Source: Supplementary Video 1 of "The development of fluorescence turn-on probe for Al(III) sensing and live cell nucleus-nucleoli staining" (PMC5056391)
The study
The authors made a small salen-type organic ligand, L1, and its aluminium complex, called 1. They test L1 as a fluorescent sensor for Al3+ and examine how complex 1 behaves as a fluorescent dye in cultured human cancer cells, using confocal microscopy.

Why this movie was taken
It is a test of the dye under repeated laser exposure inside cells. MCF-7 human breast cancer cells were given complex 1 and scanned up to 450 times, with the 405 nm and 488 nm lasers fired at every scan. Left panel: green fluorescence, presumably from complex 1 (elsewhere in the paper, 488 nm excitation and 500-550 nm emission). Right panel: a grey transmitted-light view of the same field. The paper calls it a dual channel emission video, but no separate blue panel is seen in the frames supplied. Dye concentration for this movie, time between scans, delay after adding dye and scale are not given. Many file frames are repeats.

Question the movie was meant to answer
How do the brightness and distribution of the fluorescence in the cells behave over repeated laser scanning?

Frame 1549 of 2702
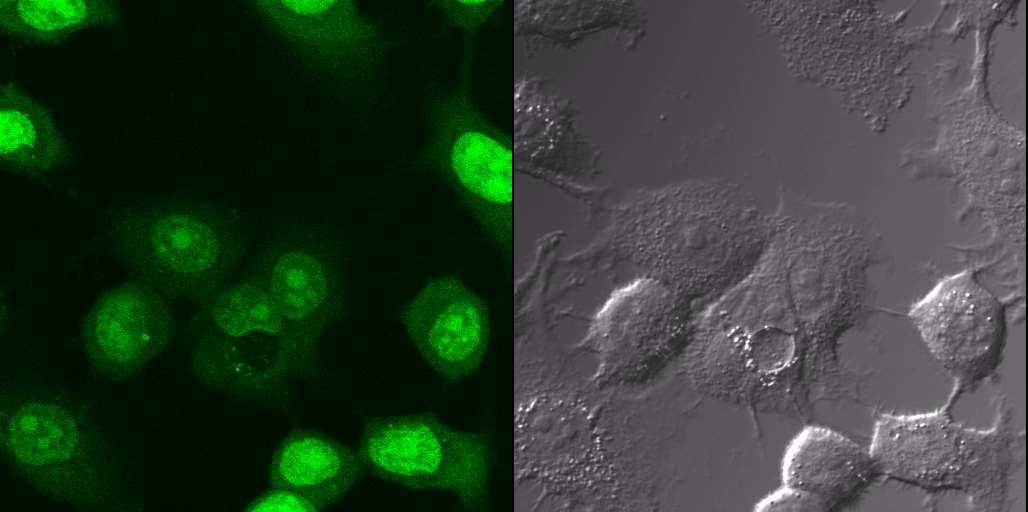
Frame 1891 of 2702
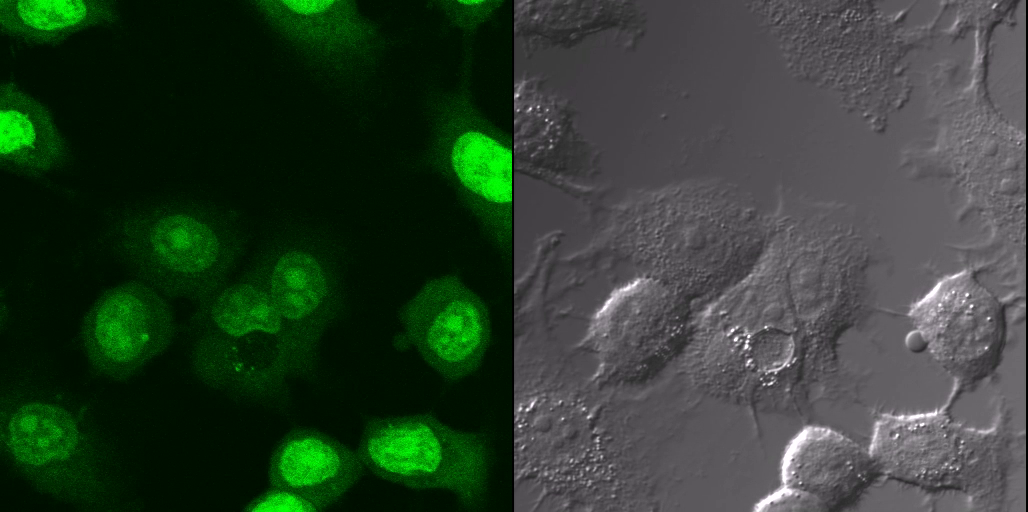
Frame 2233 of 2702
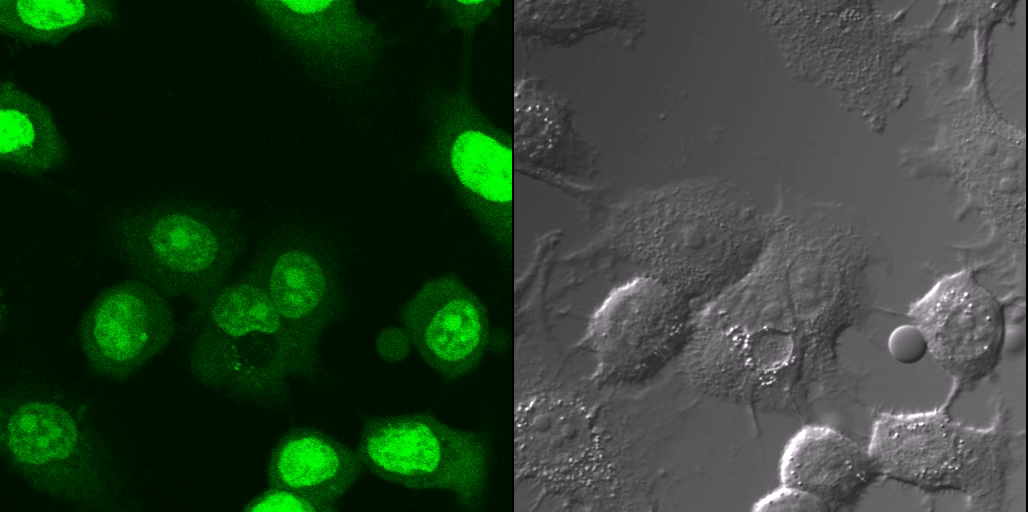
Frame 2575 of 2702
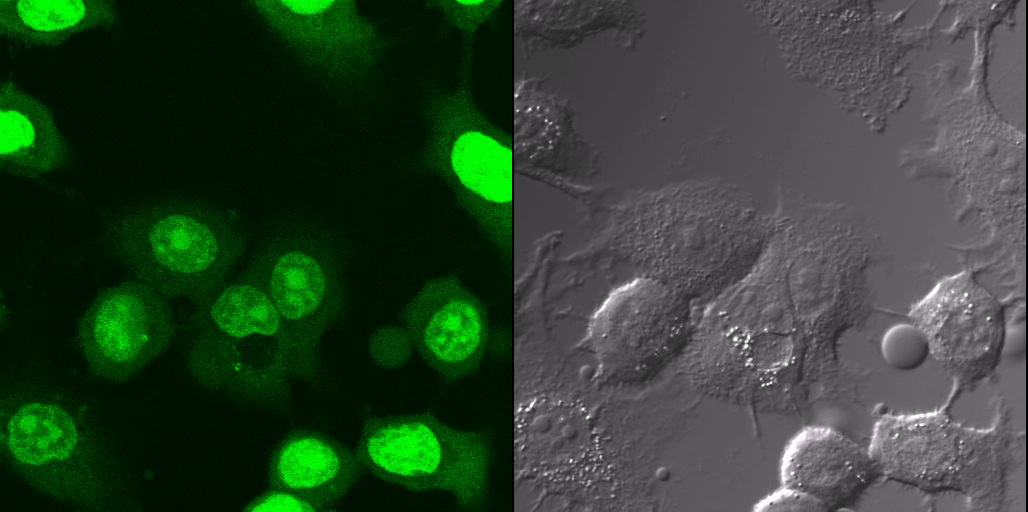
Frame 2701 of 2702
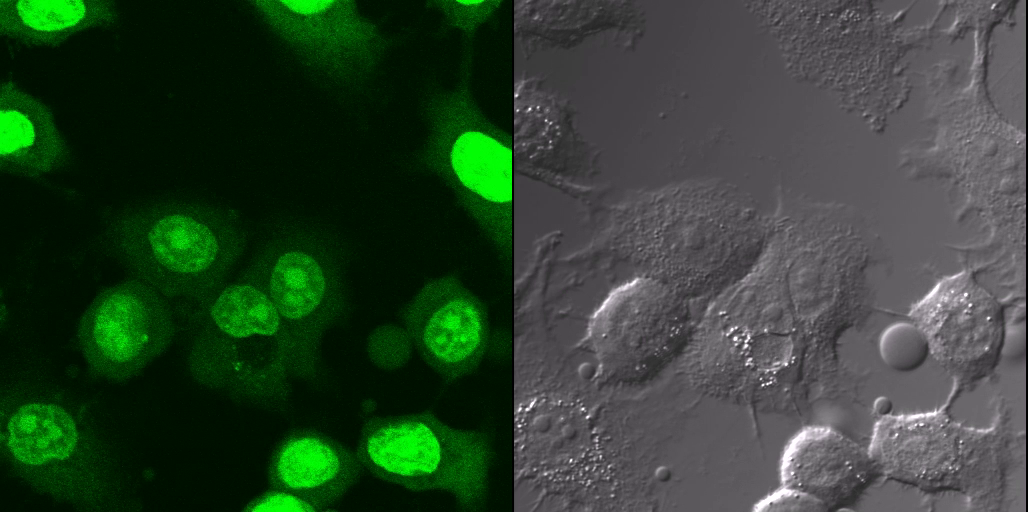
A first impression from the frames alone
A smooth spherical bleb grows at a nearly steady volume rate for about 150 scans without retracting. Seen: the edge is smooth at 1775, a small bulge is present by 1852, and it becomes a large granule-free sphere by 2701. Notes measure a slowing diameter but near-constant volume gain. Ordinary blebs are known to rebuild an actin cortex and retract. Inference: persistent inflation implies failed cortical reassembly plus sustained entry of cytosol or water, as in ATP loss, membrane ion leak or oxidative injury. A photosensitising dye would be a practical concern for a reagent intended for repeated imaging.

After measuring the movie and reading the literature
Some dyed cells grow round blisters during scanning
After about 295 laser scans one dye-loaded breast cancer cell pushes out a smooth, dye-filled blister that grows to the end of the movie without shrinking, and a minority of neighbours do something similar; this is a familiar kind of injury that I did not find mentioned in the paper, and its cause was not tested.

What is untested comes first. No dye-free, unscanned or dark control exists, and nothing reports actin, ATP, ions, oxidation or membrane failure. The movie therefore cannot say why the blebs form.

The bleb itself is real. On the left rim of a rounded cell a spot appears about frame 1761, becomes a bulge and then a smooth sphere, and enlarges for roughly 150 scans without retracting. It shows in both channels, is pinned at its cell-side edge, has no granules, and carries dye at about cytoplasmic brightness. Volume against scan number is straighter than area or radius in green (R2 0.996) and DIC (0.982), with late slowing, assuming a sphere. This is one growth curve from one cell.

It is not unique, but it is not field-wide either. Of 14 cell bodies in view, spheres clearly arise at three, one of them carrying two; three more sites are ambiguous, and at least eight show none. The responders are among the more rounded cells. The brightest nuclei are not in blebbing cells, which does not favour a simple dye-dose rule.

I read this as injury-type blebbing: membrane parted from a cortex that is not rebuilt. Failure to retract supports that only indirectly. For water entry there are two hints in one cell: its area does not shrink as the bleb fills, and its cytoplasmic dye falls about 11% while 12 other cells rise. Thinning or focus could do the same, the test was chosen after seeing the pictures, and other blebbing cells do not dim. Area growth also stopped when the bleb began. Physiological blebs can inflate with no change in total volume (PMC6391022).

Photosensitisation by complex 1 remains plausible, since dye signal in nuclei changes from about scan 40, but light alone, dye toxicity or stage stress in unhealthy rounded cells would look alike. One round body predates scanning. A motion test was spoiled by an acquisition change near scan 200.

The paper cites this movie only for photostability and tests toxicity by MTT in another line. I found no mention of blebs, and Figures 4-7 show none discussed. The supplement was unavailable. The nearest known work, TMR-TAT photodamage, already shows light-driven blebbing with dye redistribution, and with controls (PMC3056768); oncotic blebs after ATP loss or oxidative stress are reviewed in PMC3513597. What remains is a caution: a dye that stays bright has not thereby been shown to leave every cell healthy.

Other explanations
1) Light alone (405/488 nm): about 20%; same predictions here; PMC2869222 shows light alone lowers colony formation at sufficient dose and dye makes it worse. 2) Dark dye toxicity or stage stress (temperature, CO2, evaporation/osmolarity), possibly in already rounded, unhealthy cells: about 25%; favoured by the unequal response and by one round body present from frame 1; against dark toxicity is the paper's 24 h MTT with >80% viability at 100 uM, but in DU145. 3) Ordinary actomyosin or apoptotic blebbing: about 7%; no retraction, cycling or nuclear fragmentation seen, but 3 cells is few. 4) UVC/cold nuclear gas bubble (PMC4480731): about 3%; large irreversible bubble looks alike, but one cell here makes two, dye fills it, and no nuclear origin is seen. 5) Detached vesicle or debris: <3% for the main bleb (pinned base, growth from a rim spot); open for the lower-left sphere. 6) Splice, drift or focus artefact: <2% for the main bleb; both channels agree. These are rough judgements: rival causes 1 and 2 overlap with the injury class above.

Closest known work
Nearest: PMC3056768 (opened, passages): illuminating HeLa cells loaded with TMR-TAT causes endosomal release, nucleolar accumulation, membrane blebbing and SYTOX entry, with unlit and dye controls. Same: dye-loaded, lit cells bleb while dye redistributes. Differs: within seconds, >95% of cells, with shrinkage. PMC3513597 (opened, passages): review; ATP depletion or oxidative stress weakens membrane-cortex attachment and pressure drives oncotic blebs; same class, no dye. PMC2869222 (opened, passages): light dose limits, lower with dye; no blebs. PMC6391022 (opened, passages): germ-cell blebs inflate without change in total cell volume, so inflation alone does not show water entry. PMC4480731 (opened, passages): UVC/cold gas bubble; differs as above. PMC2939899 (opened; its only returned passage does not describe blebs). PMC8293990 (abstract only): swelling and blebbing in pyroptosis. Left as new: only the occurrence in this dye's photostability movie and one near-linear volume curve.

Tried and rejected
Bleb fits before scan 312 ran onto the cell edge; discarded, including a -17.9 px3/scan window. Small-bleb fits: lower-left DIC residuals high and bottom-right fits drifted, so no second growth law; the left sphere does enlarge (DIC r about 4.5 to 8.3 px, scans 410-446; green 3.3 to 5.9 px, scans 412-444). Automated onsets (scans 273-338) preceded visible bulges at some sites, so visual dates are used. Loss of organelle motion: DIC correlation steps up near scan 200 with the acquisition change, uninterpretable. Cytoplasmic dimming as a general mark of blebbing FAILED: the difference image suggested it in three cells, but patches fell only in the right cell; the bottom-middle and bottom cells ended at 1.15 and 1.10, and the left and bottom-right blebbing cells rose like the rest (1.26, 1.30). The blurred bottom-middle object gives at most a faint green haze, so it is not counted. My first draft's 'field-wide deterioration' is withdrawn. Power-law exponent depends on the assumed onset.

